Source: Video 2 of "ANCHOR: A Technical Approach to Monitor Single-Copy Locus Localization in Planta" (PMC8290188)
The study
The authors adapt a bacterial DNA-labelling system, ANCHOR, to Arabidopsis thaliana. One transgene carries a 1-kb parS target sequence and a gene for ParB fused to GFP; ParB binds parS and spreads over neighbouring DNA, which is meant to mark that site. They use it to follow a chromosomal site in root cells.

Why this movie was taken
It is one of two movies of parS-ParB:GFP in living roots, one of meristematic and one of elongated (differentiated) cells. By file order this should be the elongated cell, but no label confirms it. The plant line is T2F, with a single insertion on chromosome 5. Single panel; GFP fluorescence is shown in gray. The printed clock (min:s) runs from 00:00 to 04:54, 50 frames, about 6 s apart. The methods for such movies give confocal imaging with three optical sections 2 µm apart; how they were combined here is not stated. A scale bar is drawn, but its length is not given.

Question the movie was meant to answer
Can the GFP-marked site be followed over time in a living root cell, and how does its position change, if at all?

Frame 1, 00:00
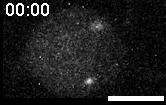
The dim, rounded haze is most likely a single root-cell nucleus filled with unbound ParB:GFP, and the two bright foci near its edge, about two-thirds of a nuclear diameter apart, are probably where the protein has gathered on parS DNA. ParB dimers recognise parS; in bacterial systems they then slide onto flanking DNA and let more ParB load (PMC8299390), so a 1-kb target can collect enough GFP to stand out above the free pool. The haze is weaker at one end, perhaps a nucleolus that takes up less ParB:GFP, or nucleus curving out of the optical sections.

The nearly round outline fits a meristematic cell better than an elongated one: Arabidopsis root nuclei are almost spherical in the meristem and spindle-shaped in differentiated epidermis (PMC8222917). T2F carries one insertion, so two foci would fit the two homologous copies in a homozygous plant, although zygosity is not stated. If the DNA has replicated, each focus could also hold unresolved sister copies. One focus is compact and bright, the other broader and fainter; loosely grouped sisters could explain that, but so could a locus at a different depth. The isolated tiny specks, some outside the nucleus, are probably detector noise.

Interphase chromatin generally jiggles within a confined territory, but the whole nucleus can also drift or rotate, so the distance between the foci will be more telling than the position of either alone. One frame cannot yet show motion.

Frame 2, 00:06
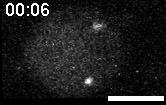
Both parS loci hold their places in the nucleus over these six seconds: each ParB:GFP focus shifts by less than its own width, and the distance between them barely changes. Neither locus shows a directed move, and the nucleus shows no obvious drift or rotation. This fits chromatin held in place by its own polymer chain and crowded surroundings, although one interval cannot show how far it may eventually roam.

The compact focus looks slightly brighter and the broader one has lost its sharp central point, but at this photon level that need not mean ParB was gained or lost, or that sister copies rearranged. Only the two foci persist, whereas the isolated specks do not recur in the same places, which strengthens the reading that the specks are noise and the foci are stable ParB assemblies on DNA.

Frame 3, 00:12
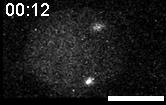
Both parS loci stay in place for a second six-second interval. Each ParB:GFP focus shifts by only a small fraction of its own width, their separation is nearly unchanged, and the nuclear haze keeps its outline, so neither the chromatin nor the whole nucleus shows a measurable move.

The compact focus now looks slightly drawn out along one diagonal, and the broader one is still diffuse and grainy. Sister copies shifting against each other could stretch a focus this way, but one frame at this photon level cannot separate that from noise.

The broader focus has now stayed diffuse in consecutive frames, so its spread is probably a real difference in depth or DNA packing. Unbound ParB:GFP should diffuse across the nucleus well within six seconds, so foci that persist against this haze imply retention on DNA, even if individual molecules exchange.

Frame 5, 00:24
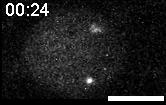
The two parS loci remain in their territories over these twelve seconds, but they do not behave identically. The compact ParB:GFP focus shifts by little more than a tenth of its width, while the centre of the broader one moves by about 0.4 of its width, mostly in the first six seconds, bringing the loci about 5% closer together. Because the compact focus and the nuclear haze show no matching shift, simple drift of the whole nucleus is unlikely. Local chromatin jiggling could explain it, as each chromosome segment is buffeted independently. The step is several times larger than photon noise alone should produce, even for so grainy a focus, although a change in the focus's shape could also move its centre.

The compact focus becomes rounder again, so the stretch at 00:12 did not mark sister copies separating lastingly. The broader focus changes from a rounded patch to an uneven, lobed one without splitting into lasting spots. Loosely clustered sister copies remain possible, but unproven.

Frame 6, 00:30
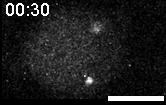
Both parS loci stay confined, and the broader one now shifts slightly away from the compact one, but it undoes only about a quarter of the approach noted at 00:24, so the loci stay closer than they began. The compact ParB:GFP focus hardly moves. A locus jiggling around a tethered position could make such a small partial return, though error in locating so dim a focus could be nearly as large.

The broader focus loses its lobes and becomes a rounder, fuzzy patch, which weakens the idea that those lobes were separate sister copies. A sharp point appears beside the compact focus, but it is much narrower than the focus itself, so it is probably noise rather than a sister copy breaking away; it would have to persist to count.

The grain within the nuclear haze rearranges completely without forming a third lasting focus, as expected for photon noise over freely diffusing ParB:GFP.

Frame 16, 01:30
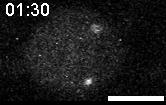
Over this full minute, both parS loci remain at their sites in the nucleus, and the distance between them is essentially unchanged. Each ParB:GFP focus ends within about a quarter of its own width of where it was at 00:30. A freely diffusing locus should wander about three times farther in a minute than in six seconds, yet for either locus the typical displacement over half a minute is hardly larger than over six seconds. This strengthens the case for confinement on this timescale, probably by the chromatin polymer and perhaps by attachments near the nuclear edge. Jiggling smaller than the localisation error would be missed.

The sharp point beside the compact focus is gone, supporting the view that it was noise. The broader focus alternates between tighter and looser, grainy shapes without dividing, so its sister copies, if there are several, show no lasting separation. The haze of unbound ParB:GFP dims by about a tenth, probably slow bleaching, but both foci stay well above it, so ParB retention on DNA outlasts a minute of imaging.

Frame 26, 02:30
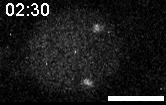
Both parS loci stay confined through a second minute, their separation varying by less than half a focus width, but the contrast between them has faded. The formerly compact ParB:GFP focus weakens slightly from 01:36 yet stays sharp until about 02:12; it is then dimmer from 02:18, and wider and drawn out by 02:24 to 02:30, with a peak about 40% below its level at the start of this minute. The other focus looks tighter for much of this stretch, so the two now look similar.

General bleaching is too slow to explain this, because the nuclear haze loses well under a tenth over the same minute and the partner focus does not fade to match. A small shift in depth, from chromatin motion or a slight tilt of the nucleus, is probably the simplest explanation, because it could blur one locus while sharpening the other without much sideways movement. Local loss of ParB, or sister copies loosening within one focus, could also weaken or widen it, but no separate spots persist. Whether the compact form returns will help decide.

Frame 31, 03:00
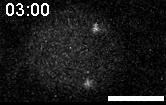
Both parS loci remain tethered through another half-minute, with their separation at 03:00 essentially the same as at 02:30. One ParB:GFP focus, the formerly compact one, sidesteps by under a quarter of its width at 02:48 and is back six seconds later, while the other barely moves. That could be local chromatin jiggling around a fixed site, but it is also close to the error of locating so grainy a focus.

The formerly compact focus stays dim and diffuse in every image of this half-minute. A spread that lasts this long is not photon noise, so the locus is probably still displaced in depth, or its chromatin or sister copies remain loosened; nothing here separates these. Its partner looks drawn out at 02:36, tight at 02:54 and ragged again at 03:00, and such quick reversals in a dim focus may be mostly noise.

Both foci still stand above the nuclear haze, so ParB remains concentrated at these sites after three minutes, even as the haze keeps dimming slowly.

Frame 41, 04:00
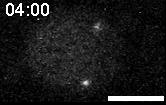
Both parS loci keep to small territories through a fourth minute, but they are not still. Their separation rises by about 5% to its widest around 03:42 to 03:48, when the broader locus steps outward by about a quarter of its width, and it has partly relaxed by 04:00. Each locus ends about a third of a focus width from its place at 03:00, the two in opposite directions, which is more than localisation error should give and cannot come from simple sideways drift of the nucleus. Slow chromatin movement could do this, as could slight rotation or deformation of the nucleus.

The focus that was diffuse at 03:00 is compact again in most images from 03:18 onward, while its partner ends dimmer and uneven. This reversal argues against permanent sister-copy separation or lasting ParB loss; a small depth change or reversible chromatin loosening remains plausible. The recovered focus is still about a quarter dimmer than in the first minute, close to the fade of the whole nuclear haze, so gradual bleaching can account for that remaining deficit. The same focus turns ragged at 03:48 and recovers six seconds later, a brief change that may be noise.

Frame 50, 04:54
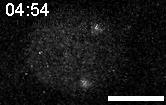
Both parS loci stay within reach of their starting sites to the end of the movie, so the marked sites can be followed in this nucleus for almost five minutes. The foci draw closer by roughly a third of a focus width at 04:12, move apart again, then approach once more around 04:42 to 04:48 and mostly return by 04:54. That fits local chromatin jiggling around an anchored position, though localisation error could account for part of it. Beneath the jiggling, the initially compact locus has crept along the nuclear edge by about 0.8 of its early width since the movie began, and the line joining the two loci has turned by about 4 degrees. Slow chromatin movement or a slight rotation of the nucleus could produce this.

The compact ParB:GFP focus is still bright at 04:30, then stays dimmer and more ragged from 04:36 onward, while its partner remains grainy. Bleaching cannot explain so quick a change: the focus loses over a third of its peak while the haze barely dims. Having already faded and recovered once, the locus is probably shifting slightly in depth or loosening reversibly, but the movie ends before recovery could be seen, and local ParB loss remains possible. No focus splits lastingly, so sister copies, if present, remain clustered or unresolved.

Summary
In this root-cell nucleus, ParB:GFP probably concentrates on parS and flanking DNA at two sites while the unbound pool fills the nucleus as a dim haze. Two foci fit homologous copies of the single T2F insertion, if the plant is homozygous; an unrelated tagged locus also shows two dots per Arabidopsis root nucleus (PMC4457028). They persist from 00:00 to 04:54 although the haze loses about 30% of its signal, probably by bleaching, so enough ParB stays at each locus to mark it, even if individual molecules exchange.

The separation of the loci stays within about 7% of its starting value, shorter from 00:24 to 01:30 and widest around 03:42 to 03:48. The broader locus jiggles about a fixed place. The initially compact locus barely moves for 90 seconds, then creeps along the nuclear edge by about 0.8 of its early width. Its focus is compact early, diffuse from about 02:18 to 03:00, compact again in most images from 03:18 to 04:30, then ragged to the end. These long diffuse spells exceed photon noise and are too quick and too reversible for bleaching. Neither focus splits lastingly.

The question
Partly answered. The marked loci can be followed for almost five minutes, and neither crosses the nucleus. The broader locus behaves as confined: its typical displacement stops growing after about a minute. The compact one shows no such limit, because its displacement keeps growing over minutes. That could be slow chromatin movement, or slight rotation of the nucleus, since the line joining the loci turns by about 4 degrees. The blank margins below and beside the nucleus shrink during the movie, suggesting the images were aligned, so whole-nucleus drift before alignment cannot be excluded. Depth is unresolved and the scale unstated, so no mobility value or confinement radius follows from this movie alone.

The cell type is probably not the one the file order implies. This nucleus is nearly round, as in root meristems, whereas the companion movie shows a long spindle-shaped nucleus, as in differentiated root epidermis (PMC8222917). This is probably the meristematic cell, although no label confirms it.

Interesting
1. The two loci stay about two-thirds of a nuclear diameter apart, without pairing. In Arabidopsis roots, homologous loci keep a nearly constant distance and overlap in under 7% of nuclei (PMC4457028), so this looks typical. The compact focus is often slightly drawn out along one diagonal in its first two minutes, which would fit unresolved sister copies, but I have low confidence in that. Genotyping, DNA-content measurement and parS FISH in the same cell type would test copy number.

2. One focus loses its compact form at 02:18, regains it by 03:18 and loses it again after 04:30. The recovered focus is dimmer by about as much as the haze has faded, so little ParB need have left. Local chromatin may loosen reversibly, or the locus may move in depth. I have good confidence in the change, low in its cause. Finely spaced optical sections with a second nearby DNA label would separate these.

3. The two loci differ in motion: one creeps along the nuclear edge while its homologue returns to its place. Local chromatin movement, nuclear rotation partly hidden by alignment, or deformation could explain it. Confidence in the displacement is moderate to good, in its cause low. Longer three-dimensional tracking of unaligned data with a nuclear-envelope marker would distinguish them.

